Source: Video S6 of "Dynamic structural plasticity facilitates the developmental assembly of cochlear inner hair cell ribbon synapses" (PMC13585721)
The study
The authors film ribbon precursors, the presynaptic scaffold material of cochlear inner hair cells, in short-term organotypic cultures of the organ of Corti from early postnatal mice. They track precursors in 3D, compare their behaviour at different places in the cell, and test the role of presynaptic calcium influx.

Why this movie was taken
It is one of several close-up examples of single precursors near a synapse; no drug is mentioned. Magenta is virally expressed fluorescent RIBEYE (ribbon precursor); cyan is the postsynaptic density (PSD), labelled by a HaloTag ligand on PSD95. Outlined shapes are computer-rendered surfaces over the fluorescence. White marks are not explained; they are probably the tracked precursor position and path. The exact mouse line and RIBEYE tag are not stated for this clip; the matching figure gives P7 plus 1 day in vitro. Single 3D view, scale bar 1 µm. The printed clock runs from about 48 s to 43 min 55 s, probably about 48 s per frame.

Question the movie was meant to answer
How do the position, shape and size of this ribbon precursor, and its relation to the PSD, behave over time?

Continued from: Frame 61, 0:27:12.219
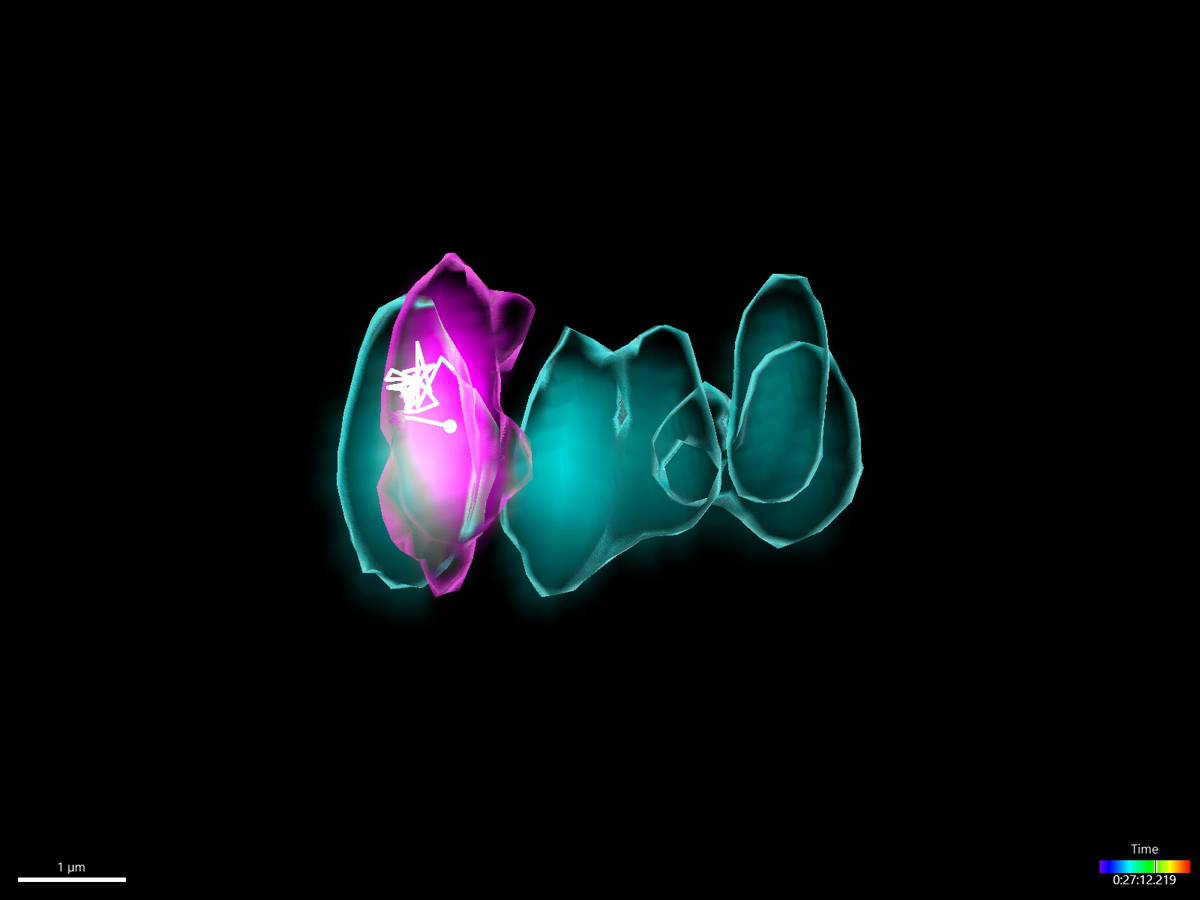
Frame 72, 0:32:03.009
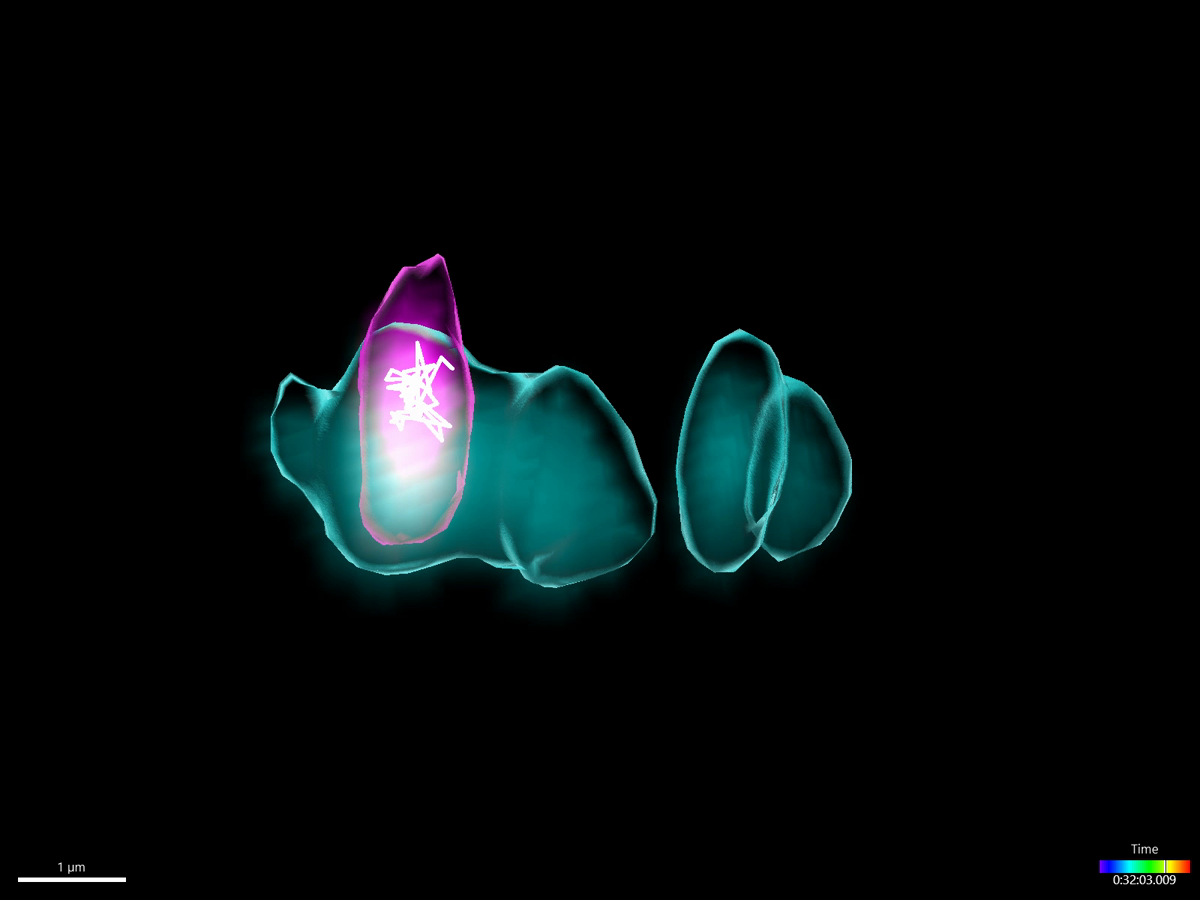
The precursor springs back from its sideways excursion and stays at its synapse, further support for a flexible tether. By 28:05 its RIBEYE core is back over the partner PSD95, which barely moves, so the return is mostly the precursor's own. It leans the same way again, by about a quarter of a micrometre, at 30:16 and is back by 31:09; the partner PSD outline moves a little with it this time, so synapse movement probably contributes. Otherwise its track adds little beyond the patch already explored.

The flank lobe is gone by 28:05, the outline width returns to about 1.1 µm, and the displayed RIBEYE area and brightness fall back to their values before the excursion. This weakens the idea that a second precursor had fused: a lasting merger should have left a larger body, unless the addition was very small. A reversible deformation, motion during the scan or a faint visitor remains possible. The precursor outline is briefly about 3.5 µm long, with a thin tail at its synaptic end, then shortens to about 2.7 µm as that tail and part of the projecting end fade. No fragment separates, so this is not evidence of fission or lasting loss.

The partner PSD outline now stays joined to its neighbour for several minutes, but the PSDs remain distinguishable in the unrendered signal, so blurred PSD95 bridging the gap is likelier than PSD fusion.

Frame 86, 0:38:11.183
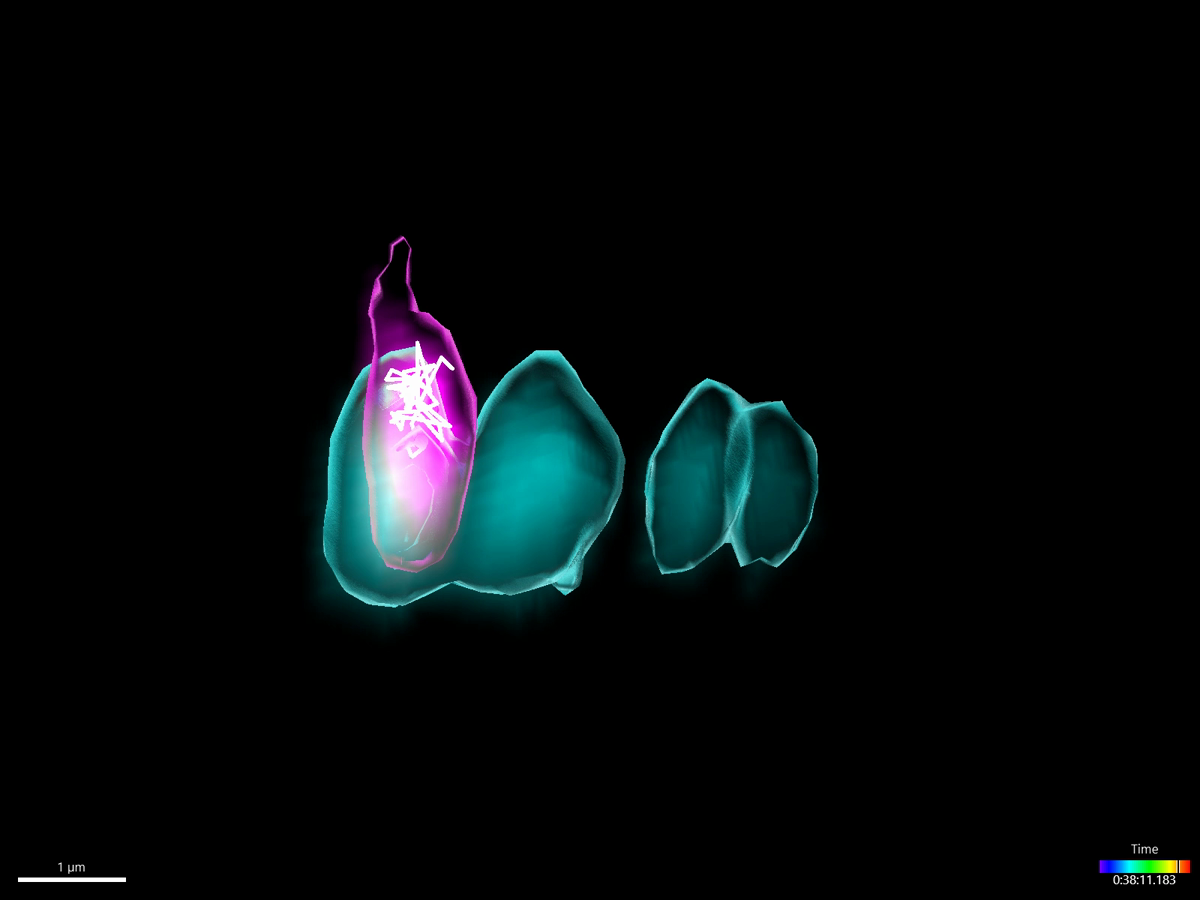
The precursor stays tethered while its free end repeatedly thins and re-forms. Its tracked centre creeps about 0.2 µm along the long axis, slightly beyond its explored patch. The partner PSD shifts the same way by a similar amount, so the pair probably moves together with the synapse or tissue.

Beyond the PSD, the rendered RIBEYE end shrinks by 35:07 to a thin stalk, with nearly the whole body over the PSD. At 36:00 it carries a dim loop on a narrow neck, and by 36:27 a stalk that brings the outline to about 3.4 µm. At 37:20 the end is blunt with a tiny separate sliver beyond it, and by 38:11 a thin tip has returned on the other side of the end. Like the speck at 22:21, the sliver holds almost no signal, and the unrendered fluorescence shows little or nothing of these stalks except a short faint tip at 36:00 and 38:11. Faint RIBEYE near the surface threshold is therefore likelier than fission. The fluorescent body itself stays about 2.6 to 2.8 µm long from 34:13 onward, with no net loss.

The core sometimes leans toward the neighbouring PSD, without leaving its partner. The PSDs separate by 34:13 and share an outline again at 38:11, which supports segmentation over lasting fusion.

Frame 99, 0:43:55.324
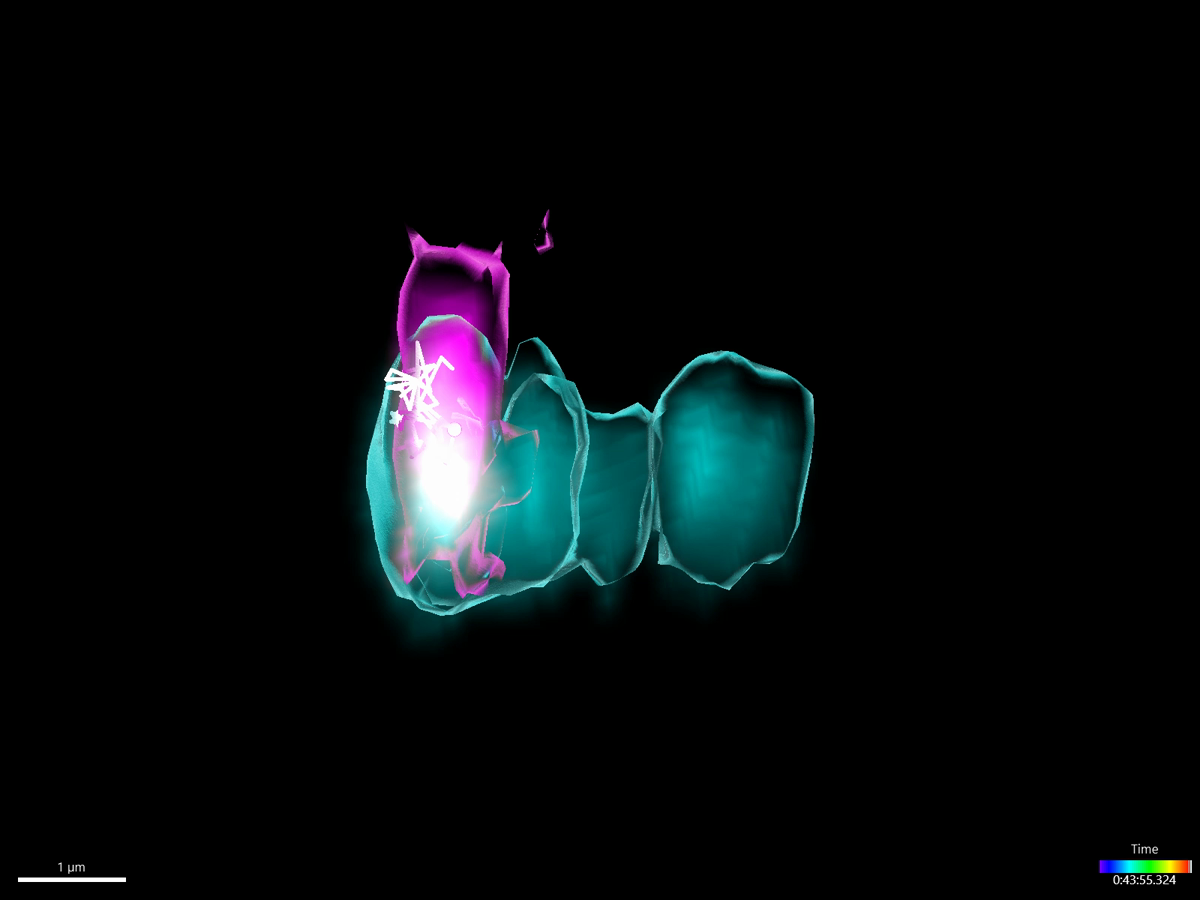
The precursor ends the movie still held at its synapse, with unstable edges around a persistent core. Its tracked centre finishes about 0.4 µm nearer the rendered neighbouring PSDs, but the partner PSD95 outline moves that way by a similar amount, so the pair probably shifts with the synapse or tissue.

The RIBEYE outline swings from about 2.6 µm at 39:04 to 3.4, 2.7 and, at 42:10, about 4.2 µm, the longest yet, before shrinking to 2.7 within a minute and ending near 3.3. At 42:10 thin tails project from both ends. The unrendered version shows them as very faint, beaded signal, while the main body is only about 2.6 µm long, so they are better read as dim edges than as a pull on the whole precursor. At 43:02 a small RIBEYE spot lies against the synaptic end. In the unrendered version it is as bright as the main body, and at 43:55 a narrow streak still adjoins that end, so it is more than edge noise. It may be a small precursor arriving and starting to merge, or a piece coming off; the movie ends too soon to tell. The final detached sliver beyond the free end is nearly empty, so fission there remains unproven.

Over 44 minutes the movie shows confined, reversible movement and fluctuating shape. The displayed RIBEYE signal is roughly half as high again as in the first five minutes, most of the rise coming in the first 20 minutes, and its area is about a quarter larger. That is compatible with net gain of RIBEYE but does not prove it, because focus, orientation, display scaling and continuing expression of the virally delivered RIBEYE are not controlled. The movie cannot identify the tether or show whether calcium influx controls it.

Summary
Inner hair cells use RIBEYE-rich ribbons to hold synaptic vesicles near presynaptic calcium channels, opposite the PSD95 scaffold of the afferent bouton. Other work shows that ribbon precursors move partly along microtubules and both fuse and divide, and suggests that confined tracks are membrane-anchored ribbons at active zones (PMC11042220).

Here one precursor overlaps what appears to be the same PSD from 0:47 to 43:55. Its centre mostly retraces a submicrometre patch, as a flexibly held body would. It shifts sideways around 10 to 11 min, at 27:12 and, less far, at 30:16, and each time it returns: by 14:26, 28:05 and 31:09. Its slow net displacement, about 0.7 µm, is largely shared by its PSD, so it is probably synapse or tissue movement.

The rendered end beyond the PSD changes most. It forms a necked cap at 14:26, a long tip at 19:17, a compact end by 21:01, a thin stalk at 35:07, and tails at both ends at 42:10. The authors' unrendered version of the clip shows little of these features, so most are dim signal at the surface threshold. No lasting fusion or fission is visible, and the tether itself is not labelled. In the authors' separate fission example, by contrast, two bodies stay apart and move individually for minutes.

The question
The movie answers this partly. Position is the clearest part: the precursor moves locally and reversibly and keeps overlapping its PSD (0:47, 14:26, 32:03, 43:55), with the best evidence of return between 27:12 and 28:05. Projected overlap still cannot prove attachment.

Shape fluctuates in the outline, from tapered (19:17) to compact (32:03) to irregular (43:55), but the fluorescent body changes less, and dim edges near the surface threshold explain much of the rest.

Length shows only a weak upward tendency. The outline is mostly 2.5 to 3.5 µm, with a brief 4.2 µm at 42:10. RIBEYE brightness and area do rise: the displayed total signal is about half as high again by roughly 20 min and then levels off, and the area is about a quarter larger. This suggests gain of material, but it is display signal that partly saturates, not calibrated fluorescence or volume, so net growth is likely rather than shown.

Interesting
First, the precursor brightens while the far PSDs do not. It could be accumulating RIBEYE at the active zone, in small unresolved additions or through continuing expression of the virally delivered protein. A change in depth or orientation, or display scaling, could do the same. Confidence is low to moderate. Calibrated 3D RIBEYE intensity, compared with distant precursors in the same cell, would test this.

Second, small separate RIBEYE spots appear beside the precursor in the unrendered version: a faint one at 26:18 on the flank and a bright one at 43:02 by the synaptic end. Small precursors may visit or merge here, or fragments may leave briefly. The first left no lasting increase in size, and the second comes too near the end to judge. Confidence is low. Faster imaging with photoactivated RIBEYE in neighbouring precursors would show where the spots come from.

Third, the farthest rendered PSDs end roughly 0.9 to 1.2 µm closer to the partner in projection, but the unrendered version shows a bright PSD on the opposite side receding by a similar distance. The surrounding PSDs therefore shift past this pair in one direction, instead of converging on it. Rotation or shear of the culture explains this most simply; bouton rearrangement is possible. Confidence in a biological cause is low. Labelling bouton and hair-cell membranes, with fixed landmarks, would separate these.

